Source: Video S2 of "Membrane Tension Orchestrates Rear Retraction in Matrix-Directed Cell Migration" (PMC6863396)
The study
The authors ask how the back of a migrating cell is moved forward during migration through three-dimensional matrix, looking especially at the behaviour of the plasma membrane there. They film cultured cancer cells and fibroblasts in fibrous matrix or on gels of graded stiffness.

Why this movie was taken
It is part of the basic description of membrane behaviour in untreated moving cells. A single A2780 human ovarian cancer cell sits in cell-derived matrix, a fibrous matrix laid down by fibroblasts that were then removed; the matrix itself is not labelled. The cell expresses farnesyl-EGFP, a membrane-targeted GFP. The single channel appears in a 'red hot' colour scale: black is no signal, then red, orange and yellow to white as intensity rises, so colour means brightness, not a second marker. Live spinning-disc confocal imaging, one panel. The printed clock runs from 0 to 300 s; with 21 frames this is about 15 s per frame. No scale bar is shown.

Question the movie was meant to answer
How is labelled membrane distributed around and inside a migrating cell, and does that distribution change as the cell moves?

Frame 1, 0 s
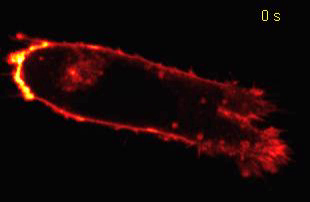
This ovarian cancer cell appears polarised for migration, with a broad, two-lobed, spiky front and a blunt, rounded rear; one frame cannot show movement, so I infer the direction from shape. In matrix-migrating cells generally, actin polymerisation extends the front, integrins grip the fibres, and RhoA-driven actomyosin contraction helps bring the rear forward (PMC5134997). As the rear advances, its membrane must be folded, internalised or flow forward, and membrane tension is expected to influence this.

Farnesyl-EGFP is anchored in the inner leaflet by its lipid tail, so its signal reports how much labelled membrane lies in each spot, not tension itself. The movie asks whether that distribution is uneven and changes as the cell moves.

At present membrane label is most concentrated in a thick, lumpy band around the rear, while the flanks carry a thin, fairly smooth line. The rear probably holds folded or densely packed membrane, perhaps small invaginations below the resolution limit, though local probe enrichment could look the same. Thin strands behind it are probably retraction fibres; the bead on one may mark an attachment or a migrasome-like swelling, which forms along such fibres in other cells (PMC7617726). At the front, label spreads through ruffles and fine spikes. Inside, a diffuse cluster toward the rear is probably Golgi or recycling endosomes. The large label-free oval just ahead of it is probably the nucleus, so the cluster would lie between nucleus and rear. Scattered puncta are probably vesicles.

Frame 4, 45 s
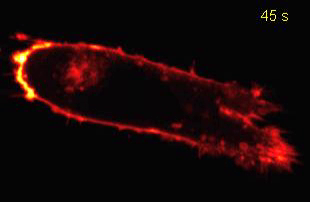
The cell is now advancing at both ends, which supports the direction I inferred from its shape. The larger front lobe pushes steadily outward while its side bulge shrinks back and membrane signal builds toward the tip. Probably actin polymerisation is being redirected along the axis of travel, with ruffles piling up membrane there. The smaller lobe extends only slightly, and the cleft between them persists, perhaps where a matrix fibre, unlabelled here, blocks the front.

The rear edge creeps forward by a small but progressive amount, while the bead on the trailing strand barely moves, as expected of a retraction fibre held by matrix. The membrane-rich band travels with the rear, keeping its bright foci, so this is a maintained domain rather than membrane left behind. Folding, invagination or local probe enrichment could still explain it.

Puncta behind the front shift or vanish between frames, consistent with vesicle traffic or movement out of focus; the perinuclear-like cluster stays toward the rear.

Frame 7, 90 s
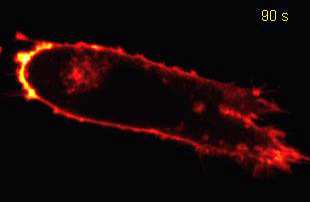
The cell keeps migrating, but its leading lobe is now changing shape more than advancing as a whole. Its broad, ruffled end narrows into a spike reaching the edge of the field, while the side facing the cleft becomes concave. Probably actin-driven protrusion is concentrating at one point, perhaps along an unlabelled fibre. Membrane signal at the tip peaks around 60-75 s, then eases as the spike lengthens, as if ruffled membrane were being drawn out, though movement in depth could also dim it. The smaller lobe and cleft barely change.

The rear again advances only slightly, and its membrane-rich band and main foci move with it while the trailing bead stays put. Forward movement has therefore not visibly used up this rear membrane store.

Behind the front, a large membrane-labelled body appears and brightens as smaller puncta come and go. These could be endosomes or macropinosomes, but no uptake from the surface is visible, and they may simply have entered the focal plane.

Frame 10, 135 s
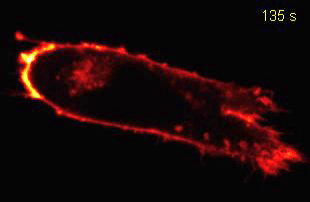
The cell is still moving its rear forward, while its larger front lobe has stopped lengthening and is rebuilding sideways. The spike holds until about 105 s, then shortens, as a membrane-rich ruffle swells from the lobe's outer side, away from the cleft. The focused protrusion I described at 90 s was therefore temporary. Probably actin assembly has shifted to a new site, as expected of a front testing different fibres.

The rear's continuing small steps show that it can advance without net extension of this lobe, which fits contraction or stored tension pulling it up. Its membrane-rich band stays bright as it moves. The band's focus nearest the beaded strand becomes Y-shaped, with an outer spur, yet the spur moves forward at least as far as the band. It is being reshaped, with no sign that an attachment is drawing it out. The strand to the fixed bead does lengthen, as a tether would when paid out from an advancing rear. The perinuclear-like cluster drifts forward too.

The large body behind the front disappears by 105 s, too abruptly to separate trafficking from loss of focus. Bodies along the nearby flank persist almost in place, at least one of them ring-like, as a hollow endosome or macropinosome would look.

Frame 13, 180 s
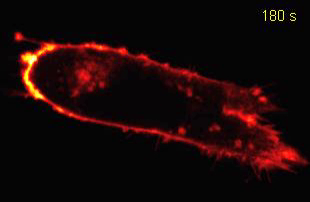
The cell keeps drawing its rear forward while its larger front lobe reorganises again. The outer-side ruffle flattens into forward-pointing spikes, the tip lengthens slightly, and fine projections multiply along the adjoining flank. Sideways rebuilding was therefore temporary too; probably actin assembly is returning to the axis of travel as the membrane folds spread out.

The rear advances only slightly. Its focus nearest the beaded strand now stands out as a knob joined to the rest of the band by narrower necks. The knob's outer end falls behind the band by no more than the frame-to-frame flicker, so any lingering attachment there is a guess. The band stays intense, and its shoulder on the opposite side keeps its label while the flank just ahead of that shoulder brightens. Folded membrane may be spreading forward along that flank, though local probe enrichment remains possible.

Not all flank puncta stay in place: one moves inward, away from the membrane, while two nearer the front shift slightly rearward by 180 s. This favours vesicle traffic, without revealing its origin. In the smaller lobe, an elongated ruffle condenses into a rounded body, possibly a closing macropinosome or just a compacted fold.

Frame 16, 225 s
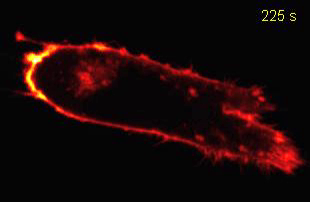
The cell's rear takes another small step forward while the larger front lobe stops extending and pulls its tip back. The spike persists until about 210 s, then gives way to a blunt, many-fingered end, and a compact membrane-rich ruffle forms on its cleft side. Actin assembly has probably shifted again, so the realignment noted at 180 s was brief. Rear advance still does not need simultaneous extension of this lobe.

The knob comes forward slightly farther than the band, so nothing is holding it fast; any attachment there is yielding or being dragged. The trailing bead hardly moves. The rear stays membrane-rich, but its shoulder away from the bead thins, while the flank just ahead of that shoulder keeps the label it gained. On the opposite, bead-side flank, a patch well ahead of the rear brightens from about 195 s and stays bright. Membrane could be gathering into folds at both sites, though movement into focus could also brighten them.

Behind the front, separate puncta give way to one elongated body by 195 s and a rounded one by 210 s, suggesting endosome fusion or reshaping; fast movement obscures their identities. The smaller lobe's rounded bodies stay near its edge, so closure and inward transport remain unproven.

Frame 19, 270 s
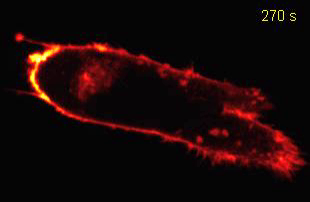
The cell goes on drawing its rear forward in small, fairly even steps while its larger front lobe keeps a blunt, many-fingered end and gains little ground. The fingers splay and a membrane-rich ruffle builds on the outer flank just behind them, so actin assembly is probably spread over several sites rather than driving one spike.

The knob again moves forward with the band. The bead stays almost fixed as its strand is paid out, and a second strand, without a bead in view, becomes longer and clearer behind the opposite shoulder. Both corners of the rear therefore probably trail retraction fibres as it advances. The band remains the most membrane-rich region, and label strengthens between the knob and the bead-side shoulder while the opposite shoulder goes on thinning. Advance is redistributing this store without visibly depleting it; folding or local enrichment could explain the strengthening.

Inside, one rounded body drifts rearward and toward the nearby flank, consistent with endosome transport. More bodies appear in the larger lobe, though entry into focus could explain them. In the smaller lobe, the edge bodies shrink and dim without visibly moving inward, which weakens the macropinosome reading in favour of relaxing folds. The perinuclear-like cluster stretches across the cell, keeping its rearward position.

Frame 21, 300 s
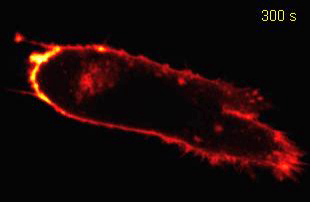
The cell ends the movie still easing its rear forward, in a step barely larger than the frame-to-frame flicker, while its larger front lobe reshapes without clear net gain. The outer-flank ruffle loses its compact form as its densest part shifts rearward and fingers spread along the edge, probably as actin support there turns over and the folds disperse.

The knob and the bead-side part of the band, already joining at 270 s, remain one thick, membrane-rich bar, so this membrane is being kept in the rear rather than shed. The second strand stays clear behind the thinner, opposite shoulder. Across 300 s the band changes shape but persists as the cell advances, and its total label hardly changes. The cluster and the probable nucleus ahead of it have moved forward nearly as far as the rear, so the cell body is being carried forward with it. The distribution is therefore polarised and dynamic, though this label cannot separate folds or invaginations from local probe enrichment, or report tension.

In the larger lobe, two neighbouring bodies give way by 285 s to one with a dim centre, then to a smaller, dimmer one. That fits fusion and shrinkage of hollow endosomes, but loss of focus remains possible. The smaller lobe's edge bodies stay put, giving no sign of uptake.

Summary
This ovarian cancer cell migrates through matrix as a polarised unit, with an exploratory front and a rear that follows in small, fairly even steps. From 0 to 300 s the rear advances by about 6% of cell length, and the perinuclear-like cluster and probable nucleus move forward nearly as far. The larger front lobe makes its net gain by about 105 s through a spike that reaches the edge of the field, rebuilds sideways by 135 s, realigns by 180 s, then becomes blunt and many-fingered from 225 s. The smaller lobe gains no clear ground. The rear moves at least as fast after 105 s as before, so its advance does not need simultaneous front extension. That fits actomyosin contraction or stored tension, although neither is labelled.

The membrane-rich band travels with the rear throughout, and its total label changes by only a few per cent as displayed. Within it, label falls by nearly a third at the shoulder away from the bead and rises by about a third between the bead-side focus and its shoulder, where a knob joins the band as a thick bar by about 270 s. A bead behind stays almost fixed as its retraction strand lengthens, and a second strand emerges behind the opposite shoulder. Internal bodies appear, move and vanish, probably including endosomes.

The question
Labelled membrane is unevenly distributed: densest around the rear, thinner along the flanks, intermediate in front ruffles, and present inside as a rearward cluster and scattered bodies. The distribution changes locally while its polarity persists. Frames at 0, 90, 180 and 300 s show the rear band advancing and reshaping; 90, 180 and 225 s show ruffles and spikes reorganising.

The movie answers clearly for this one cell in this optical section over five minutes. It answers only partly for migrating cells generally, and for what the band is: farnesyl-EGFP cannot separate folds or invaginations from probe enrichment, report tension, or reveal whether surface membrane is internalised.

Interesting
1. The rear band becomes asymmetric: one shoulder thins while membrane gathers in a bar on the side of the beaded strand, with the total nearly unchanged. Lingering adhesion could retain folds there, but strands trail from both shoulders and the knob is never clearly held back, so tethering alone explains it poorly; uneven contraction is another guess. The redistribution is clear, the cause is not. Imaging labelled integrin or paxillin and myosin with the matrix, then cutting each strand by laser, would test it.

2. Several bumps on the bead-side flank, and a patch that brightens from about 195 s, move forward by no more than about half the rear's advance, so the rear closes on them. Flank membrane may be held by matrix while the rear folds or gathers membrane. I am moderately confident they lag, less so that they are the same structures throughout. Photobleached or photoconverted flank marks would show membrane flow.

3. The cleft between the lobes keeps its membrane-rich edge while the larger lobe repeatedly remodels, and creeps forward less than half as far as the rear. A matrix fibre that bends or slides may hold it back. The persistence and slow creep are clear, but the fibre is unseen. Imaging labelled matrix in three dimensions and severing any fibre there would test this.

